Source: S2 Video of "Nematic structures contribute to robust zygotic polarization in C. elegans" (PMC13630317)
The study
The authors image the one-cell embryo (zygote) of the nematode C. elegans while it sets up its anterior-posterior axis, and build a 3D mechanical model of its contractile actin-myosin cortex to ask how the cortex's architecture bears on this process.

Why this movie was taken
It is part of the basic description of the polarizing zygote, showing the cell surface in cross-section. No perturbation is described. The strain listed for membrane imaging, GZ1559, carries GFP::PH, a plasma membrane marker, and NMY-2::RFP (myosin); only the PH marker is shown. Colour is a lookup table for intensity, apparently from dark blue (low) to yellow-white (high), not separate markers. Single panel. Spinning disk confocal, 60x oil objective; stacks covering 30 µm in 1 µm steps were recorded for this strain. The paper calls inward folds of the surface ruffles. Frame interval, scale and which end is anterior are not given for this movie; no clock or scale bar is visible in the two frames seen.

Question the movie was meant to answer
What does the zygote's surface outline look like during polarization, and does its shape change over time or differ between regions?

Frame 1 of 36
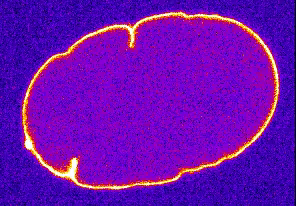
The C. elegans zygote is an ellipsoidal cell inside an eggshell. Under its plasma membrane lies the cortex, a thin actin meshwork pulled on by the myosin NMY-2. GFP::PH binds the phosphoinositide PIP2 in the membrane, so it traces the surface that this unseen cortex deforms. From other work, the cortex first contracts all over and ruffles the surface. A cue from the sperm centrosome then weakens contractility nearby, cortex flows toward the future anterior carrying PAR proteins, and the posterior becomes smooth. The movie asks where and when the surface folds as this proceeds.

Here the cortex is already contractile: the membrane is drawn into two narrow, deep folds on opposite flanks, one near mid-length and one closer to an end, with shallower dents between smooth arcs. Each deep fold shines as a single line or thick stalk, probably because two membrane sheets are pressed together below the resolution limit. The other end is smoothly rounded, so folding is already uneven. That end may be the posterior where contractility has dropped, but one frame cannot establish this. The bright spot at the opposite end could be a polar body, which usually marks the anterior, or a local membrane accumulation.

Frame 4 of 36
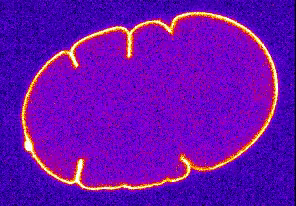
The cortex is still building contractile tension, and it folds the membrane mostly where shallow dents already existed. Three dents have sharpened into inward ruffles: two on the flank with the mid-length fold, which has itself deepened, and one on the opposite flank. The older fold near the bright-spot end keeps its depth, but its broad base narrows as the two sheets draw together.

Folding remains regional. The smooth end stays a rounded cap, now bounded by a ruffle on each flank at roughly the same axial position. These two may mark where relaxed cortex meets tense cortex, which strengthens the idea that this end is the posterior. Once formed, both shift toward the bright-spot end, and one hooks that way, as expected if cortex is being pulled anteriorly. Other folds barely move or lean differently, however, and membrane alone cannot show flow. Uneven myosin pulling or buckling of compressed cortex could drive the inward folding.

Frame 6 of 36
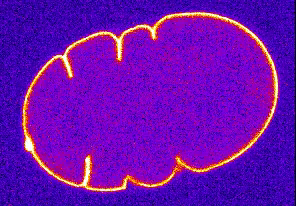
The cortex is now moving along the surface as well as folding it, and its motion has a gradient. On the flank with the mid-length fold, all three ruffles travel toward the bright-spot end, the one bordering the smooth cap farthest and the one nearest the bright spot least. Their spacing therefore shrinks while the cap lengthens, as expected if weakly contractile cortex is drawn out and compressed cortex ahead of it buckles. This supports the cap as posterior, though NMY-2 is not visible here.

The opposite flank is not simply flowing one way: its cap-side ruffle moves toward the bright-spot end, but the deep fold there moves toward mid-length and lengthens. A shallow dent between them becomes a new ruffle, so local contraction probably converges on this stretch.

Folds also mature differently. The ruffle nearest the bright spot on the first flank deepens and the V-shaped dent at the cap closes into a stalk, whereas the hooked ruffle opposite opens into a broader notch, so folding is reversible or its plane is shifting.

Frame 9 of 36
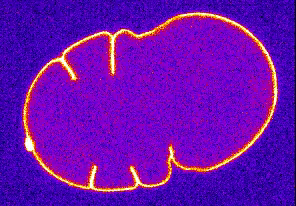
The zygote is narrowing where the smooth cap meets the folded half, probably as an early pseudocleavage furrow, which in C. elegans forms between contractile anterior and relaxed posterior cortex. On the first flank the ruffle bordering the cap keeps travelling toward the bright-spot end, then opens into a dent, leaving a broad concave shoulder behind it. On the opposite flank the cap-side notch fluctuates before sharpening into a deep fold. The cap stays unfolded throughout.

The mid-length fold roughly doubles in depth as its cap-side neighbour approaches and flattens. Compressed surface may therefore be feeding into one dominant fold instead of several, although a fold leaving the focal plane would look similar.

On the opposite flank, the new ruffle becomes a stalk whose base moves toward mid-length, closing on the cap-side notch from the other side. The old deep fold also drifts that way but shortens, reversing its earlier growth. This supports local convergence there rather than uniform anterior flow.

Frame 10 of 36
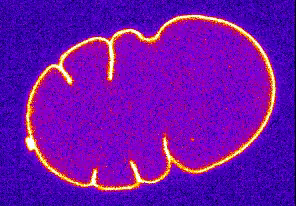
The zygote keeps folding at the border of the smooth cap: on the opposite flank the cap-side fold roughly doubles in length within one frame and leans toward the bright-spot end. On the first flank the broad shoulder steepens into a rounded notch whose low point now lies nearer the cap. Both fit a forming pseudocleavage furrow, though myosin is unseen.

Part of this change probably comes from the level at which the cell is cut. The section's area drops by about 4% in this single step, both ends move inward, the smooth cap included, and membrane and cytoplasm brighten, as they would if the optical plane moved off the cell's widest level. The sinking of ruffle mouths and the rounder lobes on the first flank, and the displacement of its notch, therefore cannot be credited to contraction alone.

The ruffles opposite change in different directions, which one plane shift explains less easily: the old fold shortens by about half while its neighbour lengthens, so ruffles probably still remodel independently. The mid-length fold keeps its length. A PH-positive punctum, perhaps an endocytic vesicle, appears in the cap's cytoplasm.

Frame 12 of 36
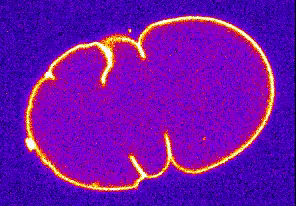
The cortex is concentrating its folding at the boundary with the smooth cap while ruffles nearer the bright-spot end disappear. On the first flank the rounded notch sharpens to a V, then closes into an inward fold. With the fold opposite, it now forms a paired constriction across the cell, strengthening the pseudocleavage furrow reading. The notch travels toward the bright-spot end as the cap's shoulder advances behind it, so its displacement toward the cap at frame 10 did not last.

The ruffle nearest the bright spot shrinks to a stub that moves toward that end. Opposite, the old fold vanishes abruptly, leaving a small membrane spot. Local tension has probably relaxed and let these folds open, though they may also have left the focal plane. The mid-length fold persists, its mouth pulled toward the bright spot while its shaft bows; the smeared membrane beside it suggests an obliquely sloping surface.

The punctum in the cap's cytoplasm shifts away from the furrow by about 2% of cell length per frame. Inner cytoplasm flowing against the cortex could carry it, but one punctum cannot show a flow.

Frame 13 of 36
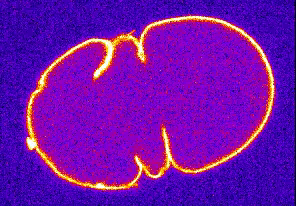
The cortex is tightening the paired constriction: the cap-side fold on the opposite flank lengthens clearly and the one on the first flank slightly, so the gap between their tips narrows. The cap stays smooth. This further supports a pseudocleavage furrow, with myosin still unseen.

On the first flank, the stub nearest the bright spot opens into a shallow step and moves farther toward that end. Its opening within the plane favours true unfolding over focal drift. The surface between it and the mid-length fold smooths into one long arc, probably as stored membrane is released. That fold's tip swings toward the bright spot while its mouth shifts back toward the cap, so the earlier pull on the mouth was not sustained.

Opposite, the neighbouring fold's mouth widens and sinks as its stalk shortens, and its tip approaches the cap-side fold, squeezing the lobe between them. The membrane spot left by the vanished fold also moves slightly toward mid-length, consistent with local convergence.

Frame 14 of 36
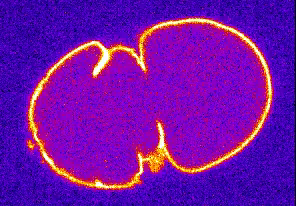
The zygote's two boundary folds come closer together, but the optical section has probably moved farther from the cell's middle, so the apparent deepening cannot be taken as constriction. The gap between the tips narrows by a fifth to a quarter, and on the first flank the surface between the mid-length and cap-side folds sinks with their mouths. In the same step the whole outline, smooth cap included, moves inward, its area falls by about 5%, and membrane and cytoplasm brighten again. A furrow encircling the cell would reach relatively deeper into such an off-centre section. The matched folds on both flanks still fit a ring-like pseudocleavage furrow, with myosin unseen.

On the opposite flank, the lobe squeezed between two folds becomes a diffuse membrane patch, probably surface cut obliquely. The mid-length fold shortens, continuing a loss that had begun one frame earlier when the section barely changed, so it is probably really opening.

Toward the bright-spot end, the last step flattens. The spot, now dimmer, stays behind outside as the membrane outline moves inward, favouring a polar body or other external membrane over a local accumulation. The cap remains smooth.

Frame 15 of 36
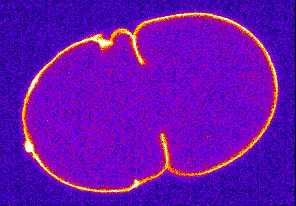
The zygote has confined inward folding almost entirely to the edge of the smooth cap. The section has regained the size it had at frame 9, within about 2%, so it again cuts the cell near its middle and the two frames can be compared. Since then the ruffle nearest the bright spot and both anterior ruffles opposite have gone, apart from a small kink on a gentle slope, and the mid-length fold has collapsed from a long stalk to a short, bright wedge, probably membrane not yet pulled flat. These folds have therefore truly opened rather than left focus.

Over the same span the boundary folds have become long, closed stalks, and the gap between their tips is about a third narrower. The pseudocleavage furrow has thus deepened overall while the anterior surface relaxed, as expected if tension or compression persists mainly at the boundary; myosin is still not visible.

Compared with frame 14, the gap widens, the outline expands at both ends and on both flanks, the external spot touches the membrane again and the diffuse patch disappears. The return of the section to the middle explains these changes together, so they are not evidence that the furrow is relaxing.

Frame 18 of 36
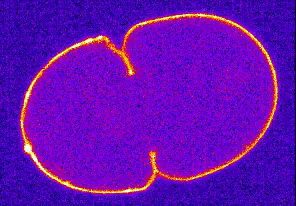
The relaxed cap is probably gaining territory as contractile cortex draws the boundary toward the bright-spot end. Both boundary folds shift that way by about 4–5% of cell length while the cap's far end barely moves. This shared direction fits anterior cortical flow better than the local convergence I inferred on the opposite flank, though the membrane does not report cortex speed.

The anterior half finishes smoothing: the mid-length wedge and the opposite kink disappear first, leaving long arcs. The outline hardly changes as they go, so true unfolding is more likely than focal drift.

The furrow then becomes asymmetric. On the first flank the fold's tip pushes inward and its mouth sinks, most abruptly at the end, when a sharp shoulder forms on its anterior side. The opposite fold loses about half of its length as its tip retreats. The gap narrows slightly before widening beyond its starting value, so the pseudocleavage furrow may be starting to relax on one side.

Two faint patches also emerge from the cytoplasm, barely above the noise: one about a third of the way from the anterior end, edging posteriorly, the other near 80% by frame 18. They may be membranes around the oocyte and sperm pronuclei.

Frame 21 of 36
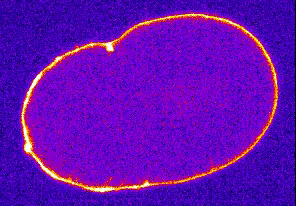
The zygote is letting its pseudocleavage furrow regress, probably because cortical tension around the ring falls and cytoplasmic pressure pushes the surface out. The opposite fold goes first, shrinking steadily to a bright membrane speck on a nearly straight flank. The first-flank fold nearly holds its depth for one frame, then retreats at a similar pace, 4–5% of cell length per frame, to a short, bright stub in a shallow notch. Both ends of the cell stay put, so this is true unfolding. Both remnants still shift anteriorly by about 4–6% of cell length.

At the same time the two cytoplasmic patches converge. The anterior one speeds up, from about a third of cell length to about 63%, while the posterior one moves inward from about 80% to meet it. These are probably the oocyte and sperm pronuclei with their surrounding membranes; in other zygotes the oocyte pronucleus also moves slowly, then fast (PMC5838244), and this furrow relaxes as the pronuclei meet (PMC2323969).

The anterior membrane becomes about 1.4 times as bright as the posterior, thicker and patchy, while the cap stays thin and even. Unflattened microfolds are one explanation; another is filopodia, which in other zygotes accumulate anteriorly (PMC6679585).

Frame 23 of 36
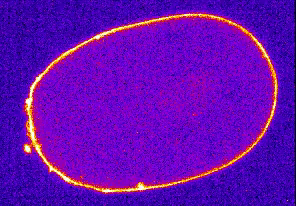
The zygote has completed pseudocleavage regression, returning to a nearly smooth egg shape. The remaining shallow notch on the first flank is gone within one frame step, and its bright stub then flattens into a slight thickening. This last step keeps the pace of the two before it, so the furrow opens steadily over a few frames, faster than it formed, as expected if ring tension has fallen and cytoplasmic pressure pushes the surface out. A small membrane stub persists on the opposite flank, so stored membrane flattens unevenly.

The two cytoplasmic patches now form one broad mass about 63–65% of the way from the anterior end, probably the pronuclei meeting in the posterior half just as the furrow vanishes.

As the flank fills out, the anterior end retracts by about 1.5% of cell length and flattens, while the cap's end barely moves and the section's area is unchanged. Cytoplasm may be redistributing into the former notch, possibly helped by remaining anterior tension. The external spot stays put and separates from the membrane again, so it is probably outside the zygote. Small membrane knobs and a faint second layer appear beside the retracting anterior surface, favouring protrusions or attached membrane there over inward microfolds.

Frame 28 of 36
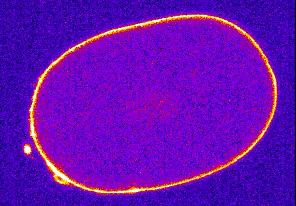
The zygote is probably now centring its joined pronuclei and centrosomes while its surface stays smooth. The merged haze brightens, often shows two lobes about a tenth of cell length apart, and moves from about 65% of cell length from the anterior end to just past the middle. In other C. elegans zygotes, joined pronuclei and asters move from the posterior half to the cell centre (PMC5838244), pulled by dynein along microtubules. PH-positive membranes gathered around them could cause this haze, though no nuclear outline is resolved. The route, meeting posteriorly and then centring, strongly supports the cap as posterior.

The last furrow remnant, the stub on the opposite flank, drifts anteriorly by 2–3% of cell length, stalls, then flattens into a slight thickening. Local anterior flow may therefore be fading, and stored membrane can persist well after the notch has filled.

Anterior knobs disappear within a frame or two and small spikes replace them briefly. This rapid turnover favours filopodia-like protrusions over folds; in other zygotes these peak just after pseudocleavage relaxes, then decline (PMC6679585). The anterior shoulder then flattens and a small membrane loop appears suddenly outside it, possibly a polar body coming into view rather than a protrusion.

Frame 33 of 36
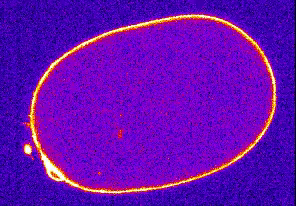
The zygote is holding its shape after pseudocleavage: both flanks stay smooth, the two ends barely move, and no division furrow forms. The last thickening on the opposite flank disappears, so the furrow's stored membrane is now flattened or internalised.

PH-positive puncta appear in the anterior cytoplasm. One seems to move inward from just beneath the opposite flank over several frames, anteriorly as well, as an endocytic vesicle carrying PIP2-rich membrane might. Larger specks deeper inside jump between frames, so they cannot be followed.

The haze reaches the middle of the cell, then narrows and fades gradually until it is lost by about frame 33. Membranes around the centred pronuclei may have dispersed, as they could when the nuclear envelopes break down, or left focus, so I cannot say whether mitosis has begun.

The loop at the anterior shoulder brightens early, then keeps its place and shape. It is probably the second polar body, which normally lies against the zygote, and the fixed external spot may be the first.

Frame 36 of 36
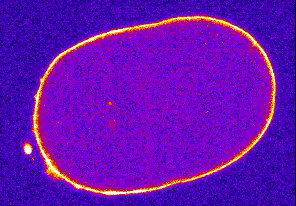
The zygote is probably starting cytokinesis, with a contractile ring beginning to pull in its equator. In the last frame shallow concavities appear on both formerly smooth flanks, on average slightly posterior of mid-length, where the first division's furrow forms in other C. elegans zygotes because the spindle lies off-centre toward the posterior. This would mean that the spindle has formed and reached anaphase, though neither spindle nor myosin is visible. The movie ends before the furrow deepens, so a weak cortical deformation remains possible.

The anterior surface retracts by about 1% of cell length and one shoulder becomes more angular, while the posterior end stays put. Small spikes keep changing anteriorly, which fits renewed contractility there. The probable second polar body collapses abruptly from a loop to a diffuse smear before the dents are clear, while the external spot is unchanged. It has probably tilted or left focus, so a small focal shift may contribute to the retraction. Cytoplasmic puncta still change too fast to follow.

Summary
The zygote's actin-myosin cortex pulls on the plasma membrane, which GFP::PH outlines. Unequal tension and flow along the cell's axis probably decide where the surface folds; myosin and PAR proteins are not visible here. At frame 1 the surface already carries two deep folds and several dents, while one end, probably the posterior, is smooth. By frames 4–9 ruffles multiply and deepen in the anterior half, and several shift anteriorly as the smooth cap lengthens, fitting anterior cortical flow. From frame 9 the cap's edge sinks into a paired constriction, the probable pseudocleavage furrow, which by frame 15 is clearly deeper while most anterior ruffles have opened. The boundary folds shift anteriorly by frame 18. The furrow regresses over frames 18–22, one flank about two frames before the other. As it does, two faint cytoplasmic patches, probably the pronuclei with surrounding membranes, converge and meet in the posterior half near frames 21–22, then move to mid-cell by frames 28–29 and fade. Shallow dents at frame 36 may be the start of cytokinesis. Real durations are unknown because the frame interval is not given.

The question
The outline changes strongly over time and differs between regions. The anterior half folds into narrow, deep ruffles (frames 4–10), folding then concentrates at the boundary with the cap (frames 12–15), and the cell returns to a smooth egg shape (frame 23). The presumed posterior cap never folds deeply. The movie answers the descriptive question clearly for this embryo and this section. It answers only partly in three dimensions: during frames 10–14 the section probably lay off the cell's middle, shrinking by up to a tenth, before returning at frame 15, so single-step changes there are unsafe. Polarity is inferred from the cap, the probable polar bodies, the furrow and the path of the probable pronuclei. The membrane alone cannot show whether tension, flow or cortical architecture causes the pattern, and one embryo cannot show variability.

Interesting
1. The furrow disappears just as the probable pronuclei meet. In other zygotes the pseudocleavage furrow also relaxes then (PMC2323969), so a shared cell-cycle signal may lower cortical tension. Confidence is moderate for the coincidence, because the patches are faint, and low for the cause. Imaging NMY-2 with a nuclear marker, with the meeting delayed, would test it.

2. The furrow's two flanks open at the same pace, 4–5% of cell length per frame, but about two frames apart. The ring may be releasing unevenly around the cell, with the same pressure and drag setting the speed. Confidence is moderate, because an off-centre or tilted section could contribute. Reconstructing whole z-stacks and measuring myosin around the ring in many embryos would decide.

3. The anterior membrane becomes about 1.4 times as bright as the posterior, thicker and patchy as the furrow regresses (frames 19–23), with short-lived knobs and spikes that return near frame 36. In other zygotes filopodia peak after pseudocleavage relaxes and reappear at cytokinesis (PMC6679585), which fits this timing; stored membrane may also contribute. Confidence is moderate, as polar bodies lie nearby. Super-resolution imaging with a second membrane dye and an actin marker would separate protrusions, folds and PIP2 enrichment.

